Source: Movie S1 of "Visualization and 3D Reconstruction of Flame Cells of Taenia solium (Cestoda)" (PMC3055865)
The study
The authors combine live imaging, fluorescence, electron microscopy and computer reconstruction to describe flame cells, the ciliated terminal cells of the tapeworm's excretory (protonephridial) system. Each has a cell body and a tuft of cilia, the flame.

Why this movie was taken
It is the live-cell part of the work. Larvae (cysticerci) from naturally infected pig muscle were punctured to drain the fluid, and the inner side of the bladder wall was spread on a slide and viewed at room temperature, unstained and untreated, by Nomarski (DIC) optics, 40× objective. The movie has three presentations: a low-magnification view of the tissue, an optical zoom (14.8×) on one cell, and a cell in relation to a protonephridial duct. Red circles mark the chosen flame cell; white arrows mark cilia. Methods give 3.2 s per frame, 34 frames; the clock in the corner seems to be playback timecode, not real time. A scale bar in µm is partly legible in the first frame.

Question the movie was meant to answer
What do flame cells look like and do in living tissue, and how do they lie relative to the ducts?

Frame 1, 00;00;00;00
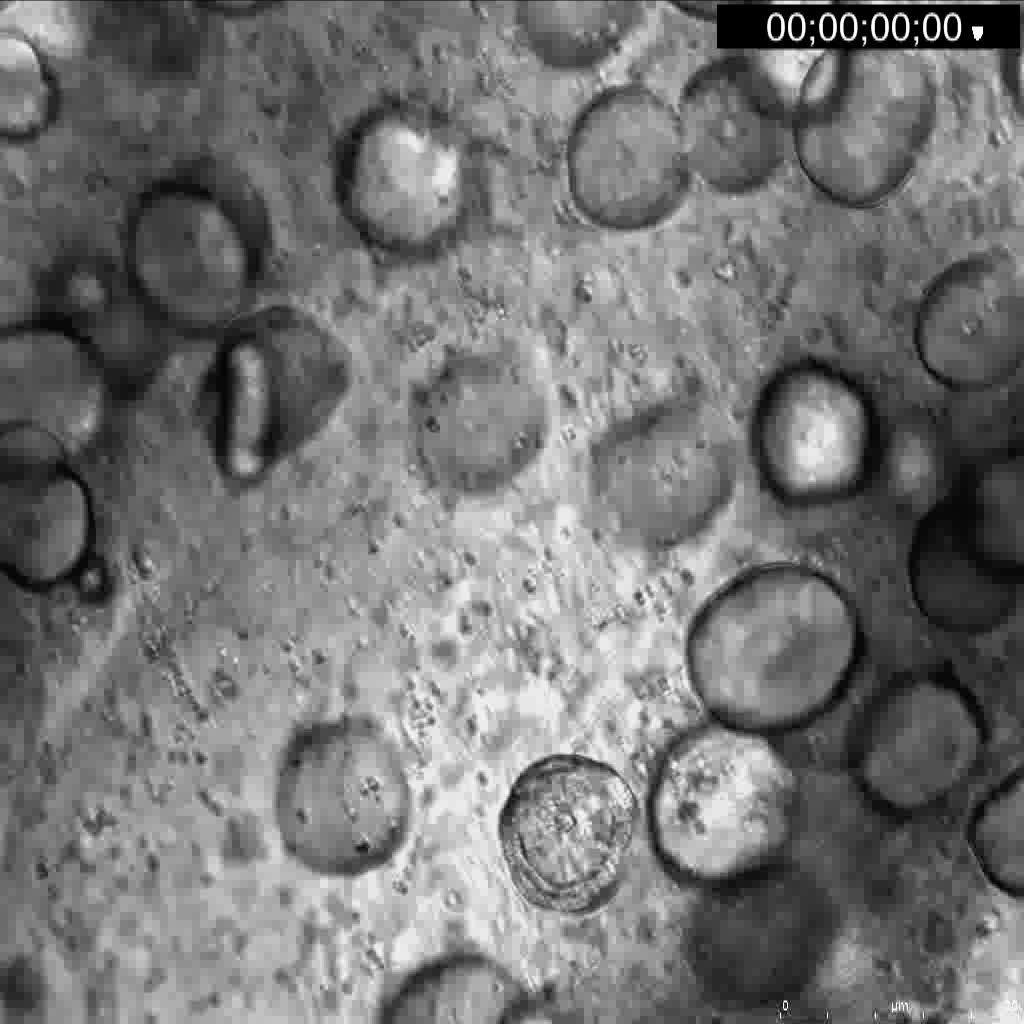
The living bladder wall of a *Taenia solium* larva, opened, drained and spread, houses a protonephridial system, which probably serves fluid balance and waste removal. In flatworms generally, each flame cell caps a fine tubule. Its ciliary tuft beats inside a barrel formed with the adjoining duct cell, helping to draw fluid through a slit-like filter and push it toward larger ducts, whose lining can modify it; tracer injections in planarians show such size-selective filtration [PMC4500094]. The movie asks whether these tufts still move in untreated tissue, and how the cells connect to ducts.

The most conspicuous structures here are not flame cells. The large, round, refractile bodies are most likely calcareous corpuscles, mineral concretions typical of cestodes; one shows concentric layers and faint radial striations, as expected if mineral is laid down around a core, though some smoother ones could be lipid or fluid droplets. Other work on *T. solium* places corpuscle formation inside protonephridial ducts, so they may belong to the same system. Between them the wall is finely granular and fibrous. A flame only a few micrometres long would be easily lost in this texture, and none is marked or identifiable yet.

The tissue looks structurally preserved, but a still cannot show beating. At 3.2 s per frame, later changes could reveal motion but probably not beat frequency.

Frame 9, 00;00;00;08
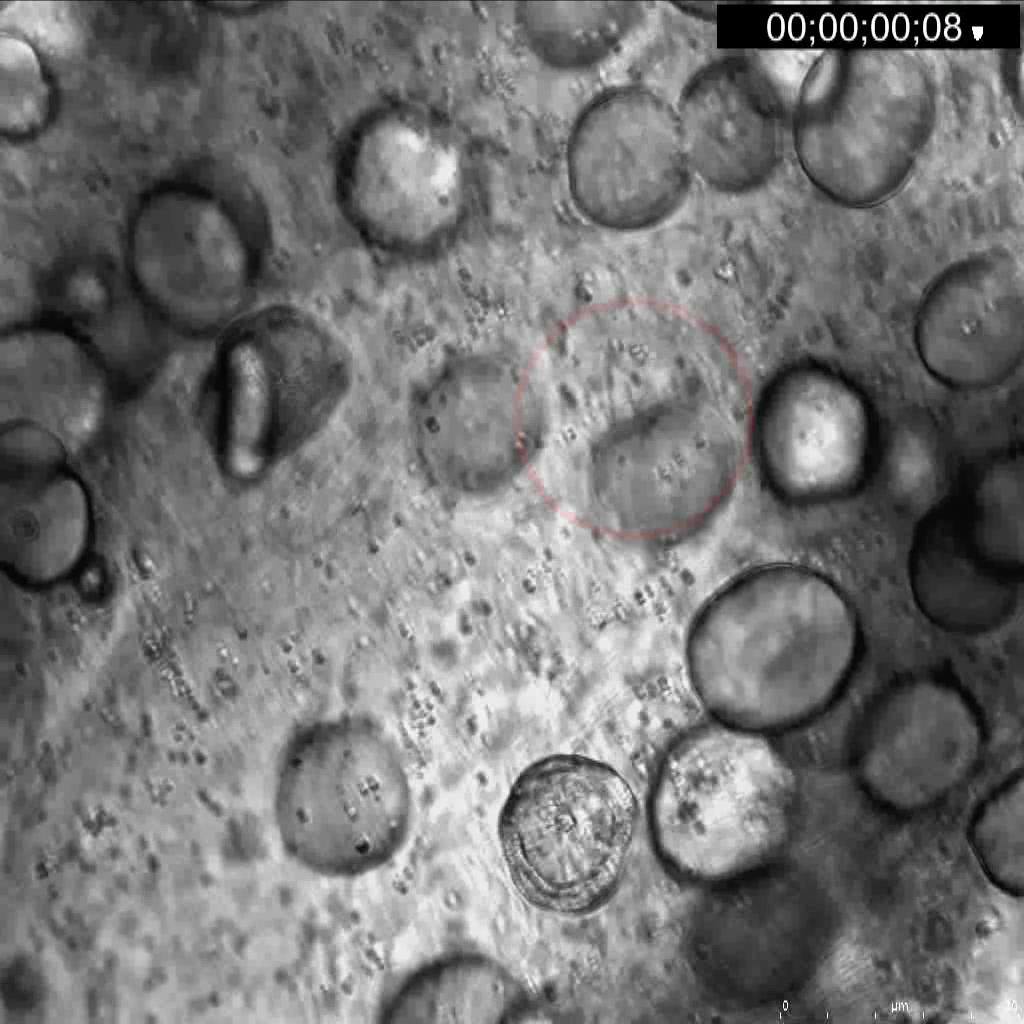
The bladder wall is shown at one and the same moment throughout this interval, so its stillness says nothing yet about muscle or cilia. No corpuscle shifts at all, and the only change is that fine detail clears evenly across the field, as expected if a single 3.2 s sample is being held on screen. The authors' circle now places their chosen flame cell beside or over a blurred, probably calcareous, corpuscle.

Just beside that corpuscle, near the circle's centre, fine parallel streaks run through the tissue. They could be the flame, since a flame cell's cilia are packed side by side into a tapering bundle, but muscle or matrix fibres of the wall could look similar, and neither cell body nor tubule can be made out. Beating, or its absence, can be judged only once the tissue is sampled again.

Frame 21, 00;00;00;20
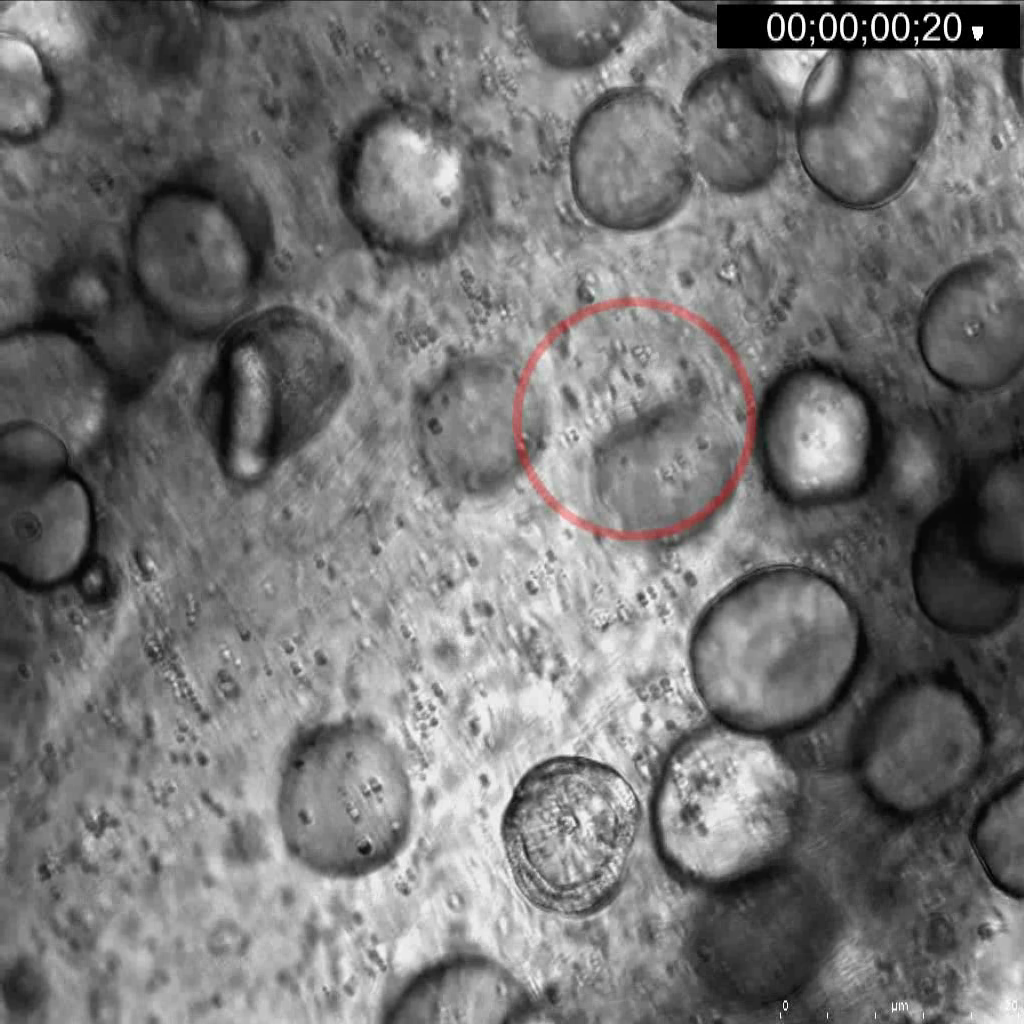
The chosen flame cell's cilia are probably moving already. Just above the corpuscle in the circle, a pale column with dark flanks changes shape when the tissue is sampled again: its sides are fairly straight at first and kinked by the end. Once the wall's slow drift is allowed for, this column changes about six times more than the corpuscle, the granules beside it or the open wall. Wall fibres would not kink like this while their neighbours keep their form, so these streaks are more likely a bundle of cilia than fibres. Two new samples, about 6 s, are too few to show a rhythm.

The wall itself slides by roughly 0.3 µm as one sheet, with corpuscles keeping their spacing, so this is passive drift or stage movement, not muscle shortening.

The scale bar ends at 25 µm, so many of the round bodies are roughly 11–18 µm across, consistent with calcareous corpuscles. The tuft fills only a small part of the circle, which makes its movement easy to overlook. No cell body or tubule is visible.

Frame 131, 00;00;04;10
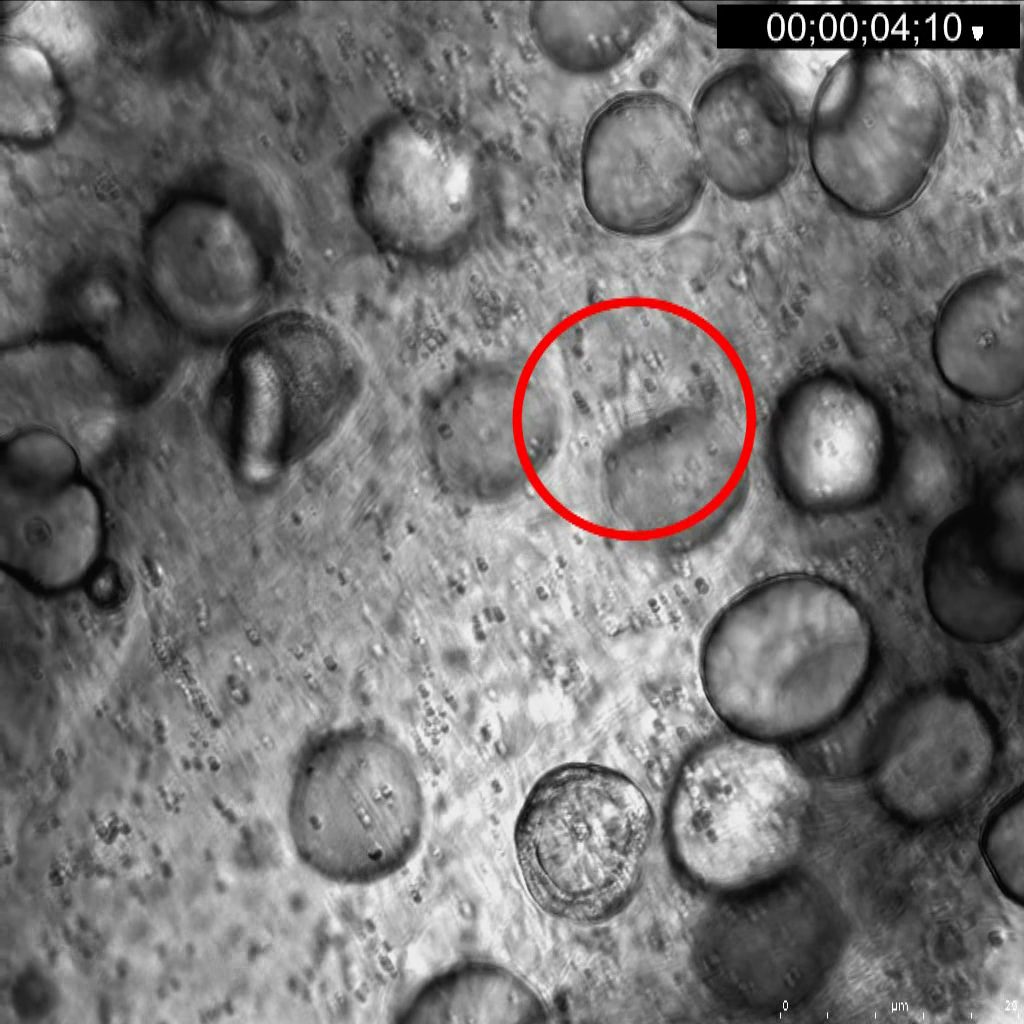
The chosen flame is beating, or at least its cilia keep changing position. Over some 35 s the pale column above the corpuscle takes a new shape at nearly every 3.2 s sample: its flanks are kinked or broken into short dark segments, then straight, then kinked again, and its tip leans or narrows. With drift removed, it typically changes around ten times more than the corpuscle beneath it or the banded granular rod a few micrometres away, so neither sliding nor refocusing of the whole wall explains it. Dynein-driven bending of many cilia packed together would change the outline in this way.

The successive shapes are scattered phases of a much faster cycle, since in motile cilia generally many strokes fit into 3.2 s; neither frequency nor wave direction can be read.

The wall slides about 1.2–1.4 µm as one sheet, with no active shortening. Muscle contraction would more likely pull neighbouring corpuscles together or pucker the wall, so the flattened tissue is probably settling or the preparation drifting. Near one edge of the field, a ring of fine granules about 4 µm wide rearranges its contents from sample to sample; this could be loose particles jostling in fluid. Neither the flame's cell body nor a duct is visible.

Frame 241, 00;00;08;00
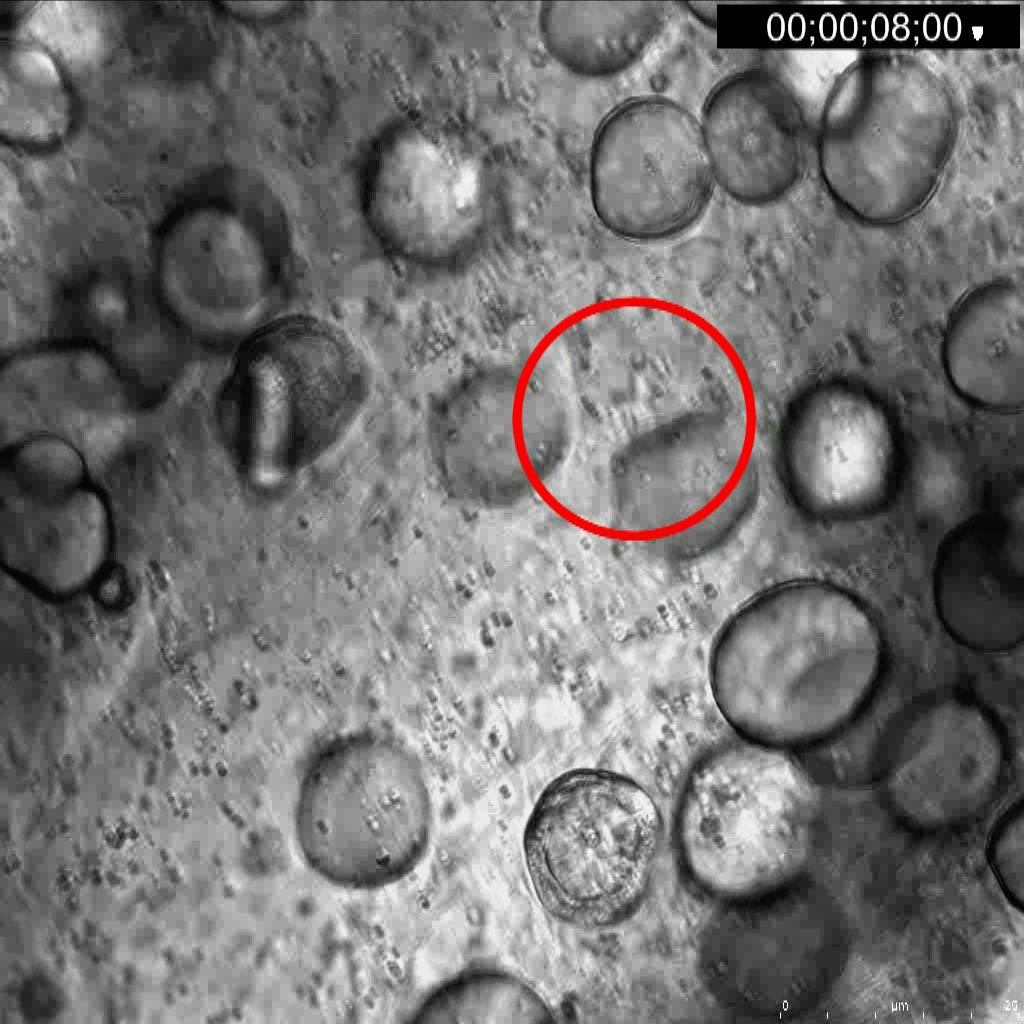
The chosen flame keeps changing shape while the tissue around it stays put. Its pale column alternates between a kinked outline and a longer, straighter one, and in most samples it changes several times to more than ten times more than the corpuscle or the neighbouring rod. This continues the back-and-forth expected of cilia beating together, caught at scattered phases.

The bladder wall creeps only about another 0.9–1.2 µm, more slowly than before and without twitch or reversal, which fits passive drift or settling better than a muscle contraction. The right lower part travels slightly farther, so the sheet may be rotating or stretching a little. No group of corpuscles draws together.

Most small granules, including those overlying corpuscles, keep their arrangement and travel with the wall, so they are probably held in tissue. One small body is different: the ring of granules near the edge of the field appears to slip past a neighbouring rod, shifting some 5–6 µm in about 20 s while its outline keeps changing. It is probably free in fluid, or motile in its own right; it has no tuft shape and need not belong to the excretory system. The flame's link to a duct cannot be judged at this magnification.

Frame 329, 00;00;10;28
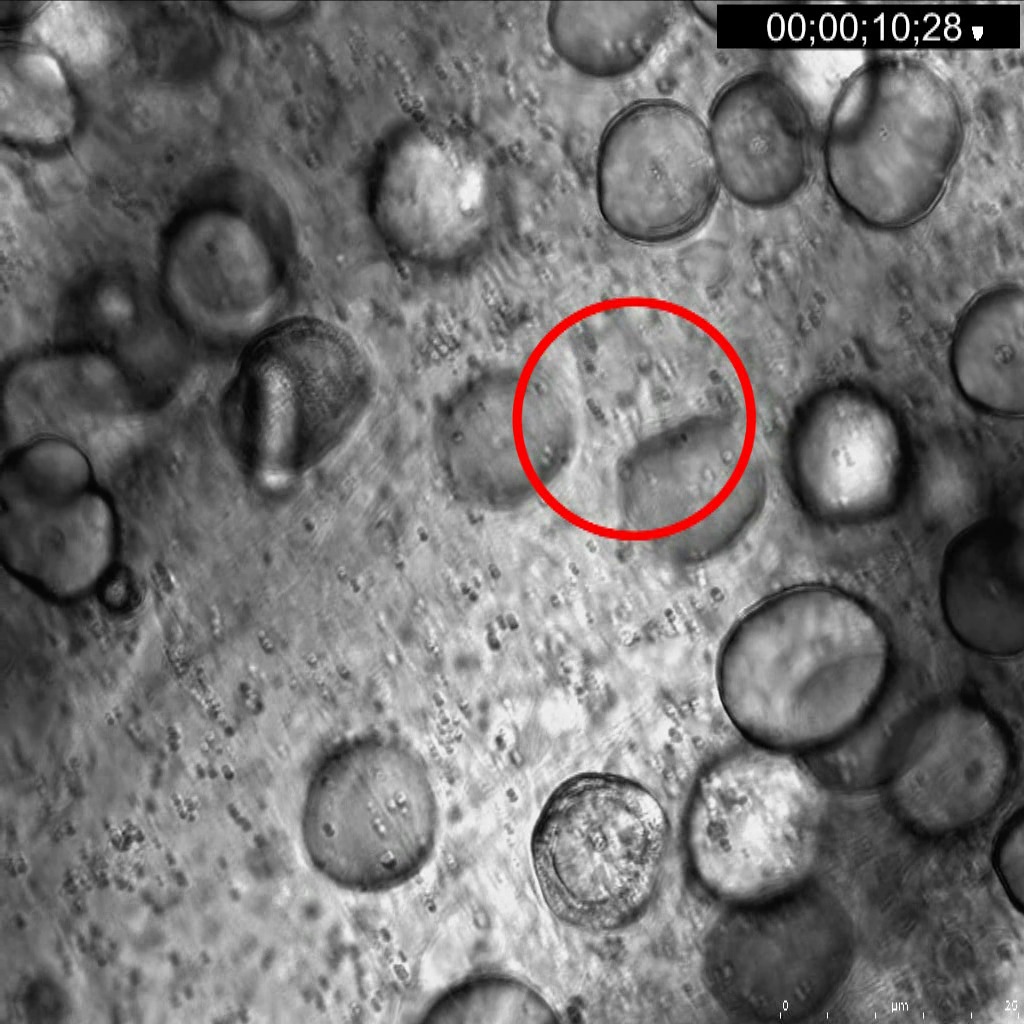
The chosen flame is still moving, though its shape varies less by the end. Early in this interval the pale column bends and kinks between samples as before; in the last several samples it settles into a long, pointed, fairly straight form and changes by smaller steps, still several times those of the wall around it. The cilia may be beating with less visible sideways excursion, or a small focal shift may hide the flanks; sampling every 3.2 s cannot tell a weaker beat from a run of similar phases.

The bladder wall is still creeping passively, by roughly 0.6–0.8 µm, in the same direction and without a twitch, pause or reversal. Corpuscles in the right lower part travel slightly farther than those elsewhere. That hints at slight stretching or rotation of the spread sheet, whereas contracting muscle would more likely draw them together, though the difference is small. Neither a cell body nor a duct can be recognised beside the flame.

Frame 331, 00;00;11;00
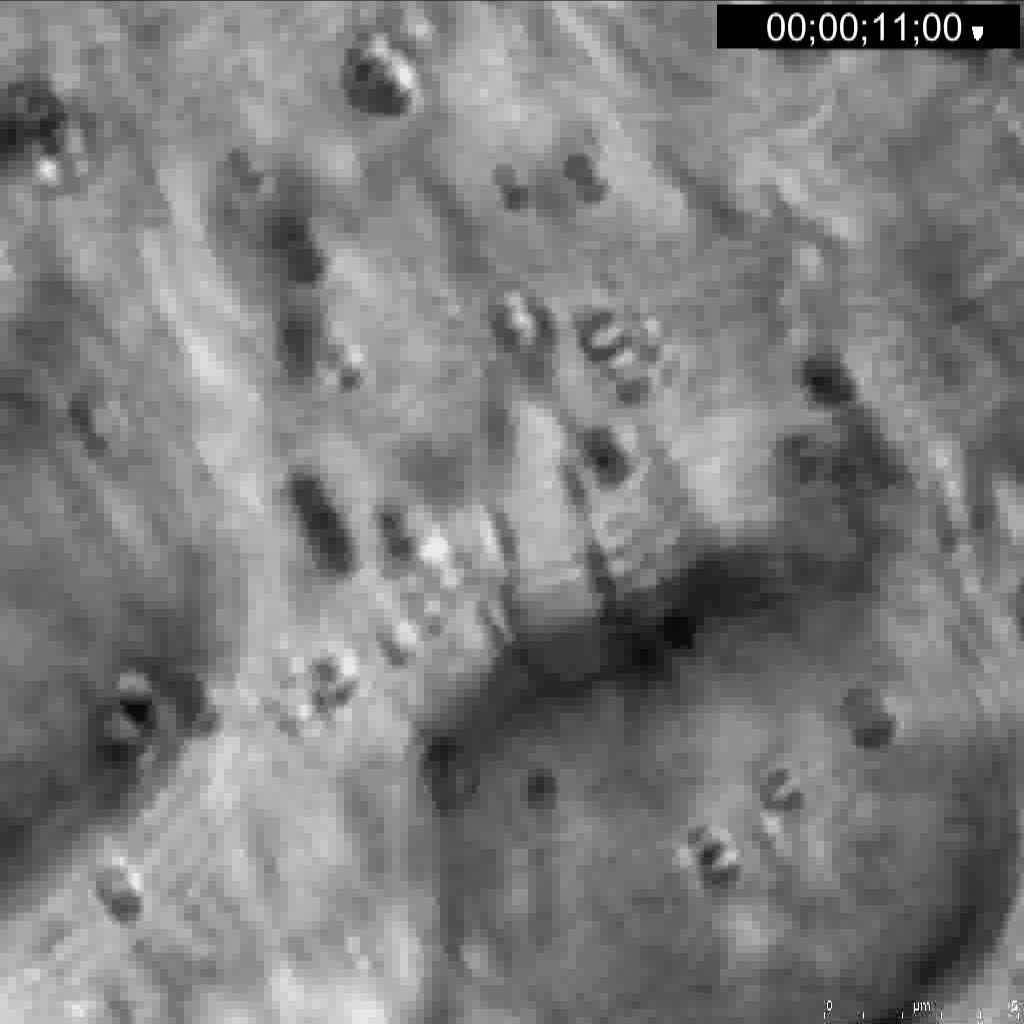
The view has switched to the optical zoom on the same tissue, so this is a change of magnification, roughly fourfold, rather than a response of the bladder wall. The flame now has form: the pale streak above the corpuscle resolves as a tapering column with dark, nearly straight sides, broad where it overlaps the corpuscle's edge and narrow at its far end. That fits a ciliary tuft, in which tightly packed axonemes rise from the cell body and converge toward the tubule. With the bar reading 5 µm, it is roughly 5–6 µm long and 2–2.5 µm wide at its base, enough for several dozen cilia about 0.2 µm thick. If the broad end is the base, the cell body would lie against or over the corpuscle, but no nucleus or tubule is visible.

One frame cannot show beating, but at this size the flanks of the tuft should reveal how it bends.

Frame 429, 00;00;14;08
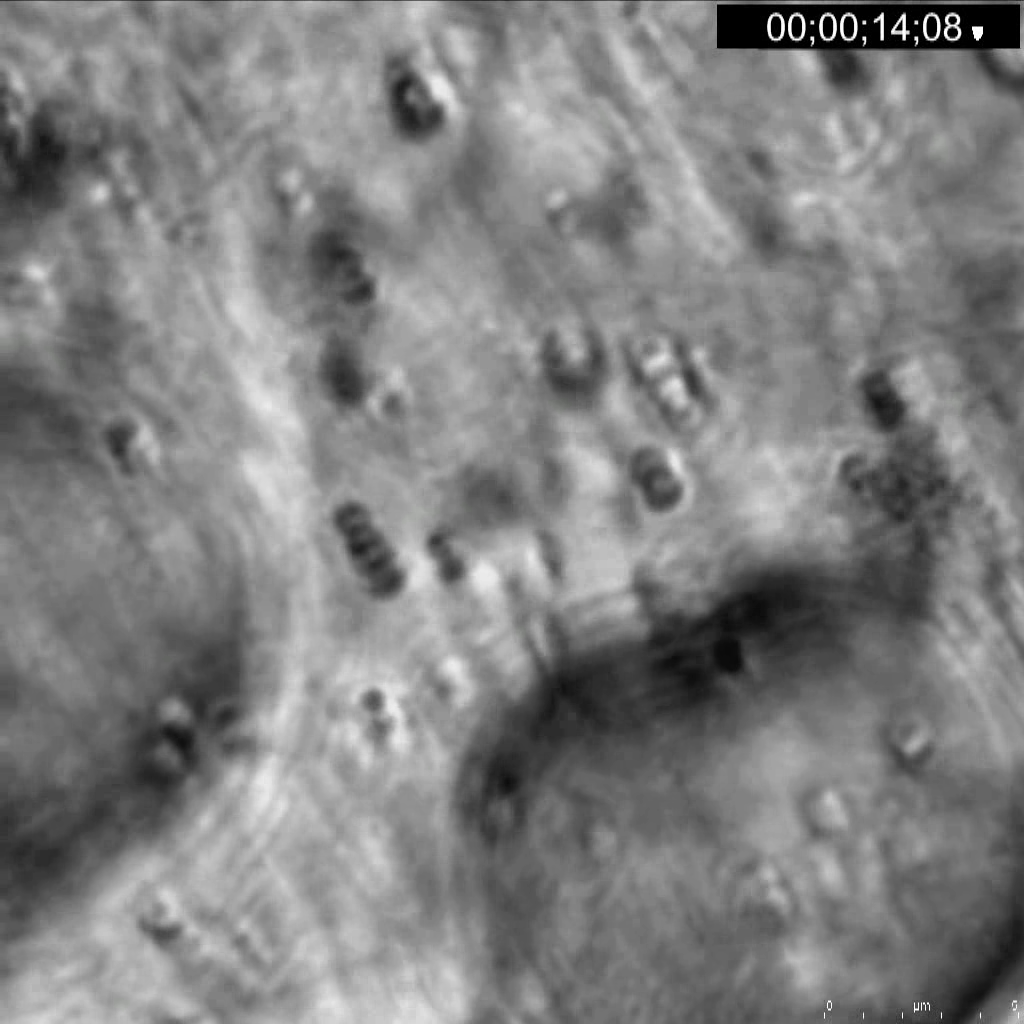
The chosen flame is beating. The authors' arrows, shown during this interval, point at the pale tapering column, and over about a minute its outline changes back and forth at almost every sample. Its flanks are smooth, then kinked with a short dark segment swinging across one side, then nearly straight, then broken up again. With drift removed, the two converging flanks change several times more than anything else in view, including a granule less than a micrometre from one of them, so the movement belongs to the bundle itself.

In motile cilia generally, dynein slides neighbouring axonemal doublets to bend each cilium; here the packed cilia probably bend together, so the whole bundle undulates inside its barrel. Samples 3.2 s apart catch scattered phases, and no frequency or wave direction can be read.

A slow focal shift runs underneath: a nearby granular rod resolves into stacked bands and granules on the corpuscle reverse contrast. That change is gradual and one-way, unlike the tuft's. The wall drifts about 1.3 µm, and the tuft's base travels with it, so the tuft is anchored in the tissue. Fine bands across the base run parallel to the corpuscle's edge and may be optical fringes rather than ciliary roots. Neither cell body nor tubule can be distinguished.

